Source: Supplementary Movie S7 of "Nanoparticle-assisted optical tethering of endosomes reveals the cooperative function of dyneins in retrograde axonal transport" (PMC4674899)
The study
The authors load fluorescent nanoparticles into endosomes at the axon terminals of live dorsal root ganglion neurons grown in microfluidic chambers, and film how motor proteins carry these endosomes along axons under different laser powers and with different particle types.

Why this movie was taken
It tests whether the particle surface matters. The particles are iron oxide nanoparticles with an outer shell of quantum dots and a 10 nm silica coat, about 160 nm in size. Bright spots are fluorescence from these particles; the axons themselves are not labelled. It is a single grey-scale panel, filmed by oblique illumination in stretches of axon away from the terminals and cell bodies. The text cites this movie for a laser power of 114 W/cm²; a related figure used 561 nm light and 10 frames per second at 45 W/cm², so the exact settings and frame rate here are unsure. A scale bar is drawn but its length is not given.

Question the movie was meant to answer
How do endosomes carrying silica-coated particles behave in axons under strong laser illumination?

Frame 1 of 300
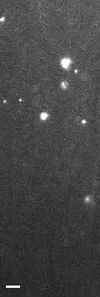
Sensory axons from dorsal root ganglia are carrying endosomes here, seen only through the silica-coated quantum-dot particles that the terminals took up. In such axons, microtubules point their plus ends toward the terminal, so dynein hauls endosomes back to the cell body, while kinesins pull the other way. From other work, a small team of dyneins usually gives fast, long runs of around a micrometre per second or more, broken by pauses, and carries growth-factor signals and material for degradation.

The experiment asks whether intense light disturbs this transport when the particle has a silica shell. Iron oxide absorbs light and could heat the endosome, and excited quantum dots could generate reactive oxygen species. Silica might limit direct contact between particle surface and membrane, though heat would still cross it.

In this opening image, about nine separate spots are visible along the stretch, scattered rather than in one file, so they probably lie in several unlabelled axons. The brightest probably hold several particles and the small ones perhaps one or a few; the faint, spread-out ones may simply lie out of focus. One frame cannot tell moving endosomes from stalled ones or from particles stuck outside the axons, nor show which way the cell body lies.

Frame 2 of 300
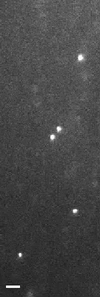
The endosomes seen now did not travel here from the opening image, because the two frames do not follow one another in time. All nine spots are gone and five others lie at new sites, yet even a fast dynein run should cover only a few tenths of a micrometre in one step at ten frames per second. A few very faint hazes stay put, which suggests the same stretch of axons rather than a shifted field. The opening image was therefore taken at some other moment, most simply a still placed in front of the recording.

This turnover says nothing about transport, and it does not show that any earlier spot was free to move. The five endosomes seen now are the population to follow. Two of them lie close together and may share an axon. Which of the five are moving or stalled, and whether light affects them, cannot be read from a single frame.

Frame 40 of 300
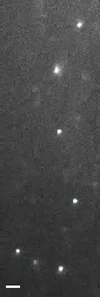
Most of these endosomes are being carried in one shared direction, presumably by dynein toward the cell body, since they were loaded at the terminals. Pace differs greatly between cargoes. The lower of the two close neighbours passes its partner early and runs on almost steadily for nearly five scale-bar lengths. The leading endosome ahead of it waits briefly, then covers about half that distance, while a newly arrived one and a faint one advance behind. Others creep by less than one bar length, and the overtaken endosome slips back about 0.4 length, then recovers about half of that. That backward slip could reflect kinesin pulling, slipping dyneins or slack in a tether.

Such variety under the same light argues against a general arrest, and probably reflects different numbers of engaged motors or local obstacles. The overtaking endosomes may share a wide axon or lie in adjacent ones. The fast cargo's growing halo is probably defocus.

Since several endosomes barely move over 38 frames, the complete turnover between frames 1 and 2 cannot have been transport.

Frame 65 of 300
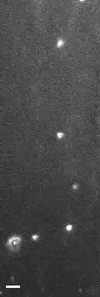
Most endosomes keep advancing in the shared direction, and the cargo that had just entered now leads the rear group: it covers a little over two scale-bar lengths at a nearly constant pace, as expected when dyneins stay engaged. The earlier fast runner slows to about two lengths, and the front endosome reaches the field edge. Behind them, the faint cargo covers almost two lengths. Its neighbour sits still for roughly two-thirds of the interval, then sets off after about frame 56, so a pause under this light can be reversible. Perhaps motors rebind or an obstacle gives way.

The overtaken endosome does the opposite, slipping back about a quarter length and then staying put. Brief kinesin pulling or elastic recoil could explain that; a lasting light-induced stall cannot be judged yet.

Two running cargoes blur and sharpen again, probably by defocus rather than particle leakage. Between about frames 62 and 65 the restarted endosome spreads into a broad ring with a bright core, its mid-field neighbour dims, the fast runner sharpens and the faint background hazes fade. So many changes at once point to a shift of the microscope's focus, not to events in each endosome. Faint new spots behind suggest continuing supply.

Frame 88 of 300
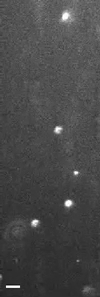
The endosomes keep travelling in their shared direction, but one now reveals a contest or a loss of grip. The cargo beside the ringed endosome advances about half a bar length, stands still for about three frames, slides back over a third of a length by frame 79, then recovers quickly and goes further. Kinesin briefly winning, dyneins being dragged backward, or dyneins letting go so that an elastic tether recoils could each do this. With the frame rate unsure, a slide lasting four frames cannot separate them.

The faint cargo behind mid-field does the reverse: it runs about one bar length, then halts. The endosome that was overtaken earlier creeps forward by less than half a length, but this only regains the ground it lost when it slipped back, so it remains close to where it began and may still be held.

Meanwhile the bright leader and a tiny newcomer at the rear each cover about two lengths steadily. If brightness tracks particle number, a heavier load, and presumably more light absorbed, does not slow transport here.

The restarted endosome dims into wide concentric rings, confirming defocus rather than leakage, while new cargo enters behind.

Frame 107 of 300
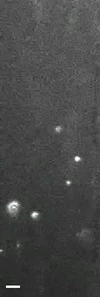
These endosomes keep heading in one direction, and a halt again proves reversible. One small mid-field cargo waits briefly, runs about one bar length as if dyneins had re-engaged, then pauses. The brighter endosome behind it goes steadily for about one and a half lengths and the ringed one covers a similar distance, its rings tightening as it nears focus. The cargo beside the ringed one, which slid back before, only creeps half a length. A blurred newcomer covers about four lengths, and the bright leader exits.

The foremost remaining endosome stays put throughout. It vanishes midway and reappears dimmer, fluctuating, in the same place, probably because its quantum dots blink, since defocus should have spread it first. Blinking can therefore hide even a bright spot for a few frames. The steady runner also dims while staying sharp, suggesting fewer emitting dots, perhaps from blinking or photobleaching. Brightness is thus an unreliable guide to load, but movement continues despite these emission changes.

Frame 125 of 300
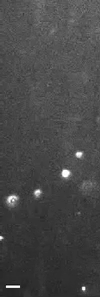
The endosomes still move in their shared direction, with one exception, and they start and stop independently. Near the field edge ahead of the others, a faint, flickering endosome appears about frame 110 and moves the opposite way by just over one bar length, with a pause near frames 114 to 121. Kinesin may be in control there, or its axon may be oppositely oriented.

The cargo beside the ringed endosome runs steadily for about one and a half bar lengths, and the blurred one covers more than three. The bright mid-field cargo goes about two-thirds of a length and then halts, while the one ahead does the opposite, sitting still for most of the interval before setting off. Opposite switches so close together argue against a field-wide effect of light, and probably reflect each endosome's own motors and local track. The ringed endosome gains only about half a length, with a small possible slip back near frame 119 that its shifting rings make uncertain.

The cargo that halts had dimmed earlier but abruptly brightens while still moving, which favours recovery of quantum-dot emission over photobleaching. The parked foremost endosome again fades and returns in place, and is lost by the end, so its absence need not mean departure. New cargo enters from the rear.

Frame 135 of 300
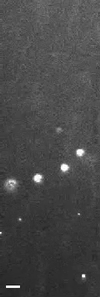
Transport still runs both ways along these axons. The faint endosome near the field edge ahead of the other cargoes now travels steadily against the shared direction, covering about one and a half bar lengths by frame 133 and then almost fading from view. A run that long and even suits kinesin in control, unlike the short backward slips seen earlier. If the shared direction is toward the cell body, this endosome is heading for the terminal, though an oppositely oriented axon is possible.

The ringed endosome and the cargo beside it each advance about one bar length at similar, steady pace. The bright cargo that had halted creeps forward again, mostly late, while the one ahead barely moves after its recent start.

A tiny endosome, already advancing faintly before, slows and almost disappears, then brightens abruptly near frame 131 and moves on. Its dots probably switched back on, or it came into focus; it is not a new arrival. A dim spot present far ahead by frame 135 may be the blinking parked endosome. Opposing runs and restarts show that both directions remain possible under this light.

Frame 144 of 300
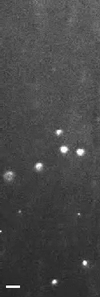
The endosome running against the shared direction keeps going, having only dimmed. Near the far edge, its faint trace brightens by frame 137 on the same heading and covers about two-thirds of a bar length by frame 143, blinking out around frame 139 and nearly lost at the end. The positions join smoothly across the dim frames, so this is very probably one cargo that goes dark at times, and the run is too sustained for a brief slip, so kinesin probably still drives it.

The dim foremost endosome brightens almost in place, which supports the blinking parked cargo, then drifts back by less than a quarter length; weak kinesin pulling or tether slack could do that.

Elsewhere, forward transport continues. The bright mid-field endosome, creeping before, now runs steadily for about 1.3 lengths and draws level with a neighbour that stays parked. A defocused cargo also sweeps past that parked one without shifting it, so they probably occupy separate tracks or axons. The ringed endosome and its companion advance more slowly, while another cargo enters from the rear.

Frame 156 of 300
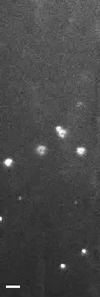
Dynein-like forward transport continues, and what looks like one endosome splitting in two is better read as two cargoes coming close. The parked foremost endosome goes dark just after frame 144, leaving at most a faint trace, while the bright mid-field cargo advances steadily by about 1.2 bar lengths. By frame 156 the parked one shines again within about a quarter length of its old place, now touching the mover's image, so blinking explains its return. Whether they share an axon should show when the mover passes or stops.

The ringed endosome waits briefly, then covers about one length while sharpening; its companion goes about as far while spreading into a ring. Opposite focus changes mean the two lie at different heights, so that one nears focus as the other leaves it; this could come from their own tracks or from a shift of the microscope's focus.

Speeds remain individual: a tiny cargo speeds up after creeping, the rearmost slows by nearly half, and the right-hand mid-field neighbour stays parked. The light imposes no common behaviour.

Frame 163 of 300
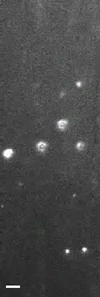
Two endosomes that met in mid-field now look like one, but the image does not show that they fused. The bright mover keeps its earlier pace, gaining about 0.6 bar length, and its centre passes the parked cargo's position. That the parked one did not slow it favours separate tracks, or enough room to pass. The parked particle leaves no distinct spot behind, so it may be dark, hidden in the mover's ring or carried along.

Each endosome still sets its own pace. The leading faint cargo sharpens while covering about 1.4 lengths, and the rearmost covers about 1.1, drawing level with a neighbour that has almost halted. The ringed endosome's companion slows to a creep, while the formerly parked right-hand neighbour edges forward, mostly late, as it defocuses.

Most moving cargoes take longer steps in the same first and last frames. Uneven frame timing explains this better than a shared motor burst, so only pace differences between cargoes are secure.

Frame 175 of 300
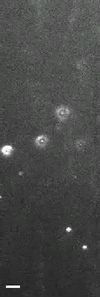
The two endosomes that seemed to merge are separate after all. The bright mover pulls ahead by about 0.8 bar length, and a compact spot appears behind it from frame 165 and stays put. This is probably the parked cargo, which was therefore neither fused with the mover nor carried off. It brightens by frame 169, is dark at 171, returns at 173 and almost vanishes by 175, as expected from blinking dots in an endosome that remains anchored or without productive motors. Passing without dragging it along again favours separate tracks or axons.

Dynein-like transport continues elsewhere at individual paces. One rear endosome covers about 1.5 lengths, dimming and recovering as it goes, while its neighbour scarcely moves. The ringed endosome has slowed to about a fifth of a length, its companion creeps less than half, and the leading cargo gains about 1.4 while spreading out of focus. Most movers again share a longer step, between frames 171 and 173, which supports uneven frame timing over a joint motor burst.

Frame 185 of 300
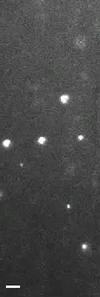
The mid-field endosomes are not all in transit: the companion of the formerly ringed endosome has now halted, after creeping, while dynein-like transport carries others around it. The bright mover gains one bar length, the leading faint cargo about 1.5, and the rear runner about 1.6, passing its still-parked neighbour by an even wider margin. The formerly ringed endosome and the right-hand cargo each gain about half a length. Nearby cargoes keep such different paces that engaged motors or local obstacles again explain more than a shared effect of light.

Between about frames 175 and 180 the halted companion, the bright mover and the right-hand cargo all tighten from rings or haze to compact spots, while the parked rear endosome gains a halo. Cargoes far apart, moving and still, change together, so the microscope's focus probably shifted and those at another height went the other way. The brightening therefore need not mean added particles.

The parked cargo behind the mover shines at frame 177, is dark at 178, returns in place by 180 and is lost afterwards, consistent with blinking. Every cargo repeats its position at frames 182 and 183, probably a duplicated frame rather than a joint pause.

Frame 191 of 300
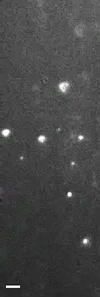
The parked rear endosome has started moving again, so a halt that lasted through the previous interval and beyond was not a permanent light-induced arrest. It inches ahead by about 0.4 bar length, mostly after frame 188, as if dyneins regained grip or an obstacle gave way. Its runner neighbour, the bright mover and the leading faint cargo each cover about 0.8 length.

Of three endosomes lying almost abreast, one advances about 0.7 length, the middle one barely creeps and the third stays put, so pace is still set cargo by cargo. All cargoes hold position between frames 187 and 188, probably another duplicated frame.

A slowly advancing haze in mid-field gives way to a small sharp spot at frames 190 and 191, probably one cargo coming into focus, though a second, blinking one is possible. The mover swells and turns mottled, as defocus would produce. A tiny spot about three lengths behind it, seen only at frame 191, may be the blinking parked cargo relit near its old place.

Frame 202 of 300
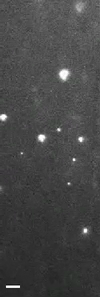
Dynein-like transport continues, but two cargoes change pace in opposite ways. The rear runner covers most of its 0.75 bar length by frame 195, then nearly stops, whereas the bright mover barely advances until frame 195 and gains most of its 0.8 length after frame 198. Uneven frame timing cannot produce both, so motors on the runner probably disengaged or met an obstacle while the mover's gained grip. The runner also dims sharply while staying compact, so dots probably went dark; particle loss is not needed.

The spot about three lengths behind the mover now persists at one site, vanishing at frame 197 and returning in place at 198. This strengthens the reading of a parked cargo with blinking dots.

The endosome that restarted in the rear keeps going for 0.75 length, so its recovery was sustained. The leading cargo gains about 1.7 and the left-hand one 1.1, while the halted companion stays put and the right-hand neighbour perhaps drifts back a tenth.

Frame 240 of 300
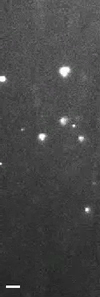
Dynein-like transport restarts in one of the small rear endosomes, probably the runner that had nearly stopped. It stays parked until about frame 212, then covers almost four and a half bar lengths at a fairly even pace, brightening before its image broadens, so neither its halt nor its dimming marked lasting damage. It passes close to the blinking parked cargo, whose faint spot is still in place as it goes by, again favouring separate tracks or room to pass.

The bright mover does the opposite, edging forward by at most a quarter length until about frame 204 and then staying fixed. The halted companion and right-hand neighbour also stay put while nearby cargoes run, so local conditions probably still set the pace. The left-hand endosome covers 2.7 lengths, nearly stopping from about frame 210 to 220 and making half the distance after frame 227. A small cargo passes the right-hand neighbour, travels 2.4 lengths and stops by frame 234.

The rearmost bright endosome slips back slightly until frame 215, then recovers and advances, as if opposing kinesins or weakened dynein grip gave way to renewed pulling. No new cargo enters behind it, so the supply seen earlier has paused.

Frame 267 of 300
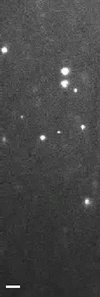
Dynein-like transport resumes in several paused endosomes, while the rear runner stops just short of the parked bright mover. The runner covers about 2.7 bar lengths by frame 258, almost in line with the mover, then stays about 0.8 length behind it. Both may have met a local obstacle or a poor stretch of microtubule in one axon, but a chance loss of motor grip is also possible. Their images stay separate, so nothing suggests fusion.

The small cargo that had stopped by frame 234 waits until about frame 245, then gains 2.5 lengths, fairly evenly once moving. The long-parked right-hand neighbour restarts too, but creeps only 0.8 length. The rearmost endosome moves 0.6 length, mainly between frames 249 and 258, then halts, while the left-hand cargo gains two lengths with a brief pause. The companion remains parked.

Recovery is therefore still possible late under this light, though not shown for every cargo. A tiny spot at frame 267 is probably the blinking parked cargo, relit near its old site.

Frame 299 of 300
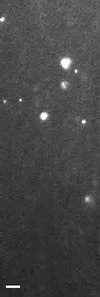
Dynein-like transport recovers even in the companion endosome, which had been parked since about frame 185: it stays still until frame 272, then covers about 1.5 bar lengths. Even so long a halt was therefore not permanent.

The bright mover shows competing forces more clearly. It slides back about 0.4 length by frame 278 and lies against the runner's image until frame 294, then gains almost one length by frame 299. The gradual slide, over about ten frames, suits kinesin pulling or slipping dyneins, and the rapid advance renewed dynein grip or release from an obstacle. The runner stays behind, now dim and mottled, so contact produced neither fusion nor towing.

The right-hand neighbour also slips back before advancing, while the small cargo passes the pair and gains 1.3 lengths. The left-hand endosome runs about two lengths and then stops near frame 290. The rearmost endosome barely moves, and still nothing new enters behind it.

Across the movie, silica-coated cargoes under this light pause, slip and restart individually, but not all recover: the blinking endosome that was overtaken at the outset shows only as weak traces now, still near its first position. Without other powers or coatings for comparison, the movie cannot show that silica protects them.

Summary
Sensory axons carry particle-filled endosomes along microtubules, probably with dynein pulling toward the cell body and kinesin able to oppose it. Frame 1 matches the last frames spot for spot, so it is a copy of the ending placed first, and the usable sequence starts at frame 2.

Most endosomes travel in one shared direction, each at its own pace. New cargo enters from behind until about frame 137, and none after that. Some slide back and recover (frames 75–85, 266–299), and one faint endosome runs the opposite way from about frame 110 to 144. Two cargoes touch at frame 156 but separate by frame 175. Long halts end: one rear endosome restarts by frame 191, the runner after about frame 212, and the companion, parked since about frame 185, after frame 272. One endosome, overtaken at the start, blinks and stays within about half a bar length of its first position to at least frame 278. Rings that come and go around frames 62–66 and 155–180 affect many cargoes together and are focus shifts. Repeated frames, mostly after frame 159, make timing uncertain and the scale bar is unlabelled, so no true speeds can be given.

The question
The movie answers this partly. Under this illumination, endosomes carrying silica-coated particles mostly keep moving in one direction, with individual pauses, slips and restarts and no general arrest. Frames 2–88 show sustained runs; frames 185–191, 212–240 and 272–299 show recovery from halts. Not every cargo escapes: the blinking one barely moves all along. The bright mover falls from about 11 bar lengths per 100 frames at first to about 1 at the end, and the rearmost from nearly 6 to about 1, more than the repeated frames explain. The left-hand cargo keeps about 7, so there is no uniform slowing. Slow cargoes also stay in view longest, so this late slowing cannot be assigned to light. In companion Movie S5, one endosome stalls near one place and drops back about a dozen times; in S8, three stay held at marked sites to the end. No cargo here repeats the S5 cycle, but the settings of those movies are unknown to me, so they are not matched controls. Without lower powers, uncoated particles or a pre-exposure baseline, the movie cannot show whether light changes transport or whether silica protects it. Heating and oxidative damage were not measured.

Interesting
First, two endosomes stop, slide backward and then recover (frames 75–85, 266–299). This could mean kinesin pulling, dynein slipping, or dynein release against an elastic tether; I am confident of the motion, not the cause. Vesicles carrying only dynein and kinesin already run, pause and reverse (PMC10662051), so light need not be involved. Acute motor inhibition, light-off controls and calibrated tracking would separate these.

Second, one faint endosome runs about four bar lengths against the shared direction (frames 110–144). It may be heading toward the terminal, or lie in an oppositely oriented axon. In other sensory axons, transport of growth-factor cargo was almost always toward the cell body, with only two brief reversals seen (PMC9008462). I am fairly sure it is one cargo, because its positions join smoothly through dark moments. Axon labelling, EB3 comets for microtubule polarity and a non-blinking endosome marker would test this.

Third, the blinking endosome stays near one site while others pass without towing it (frames 2–278). It may be anchored, lack productive motors, be held by light damage or occupy another axon. Its identity is clear up to about frame 124 and likely after that, because it relights in the same place; the mechanism is unknown. Three-dimensional imaging with labelled microtubules, actin and membrane, plus a light-off control, could show what holds it.

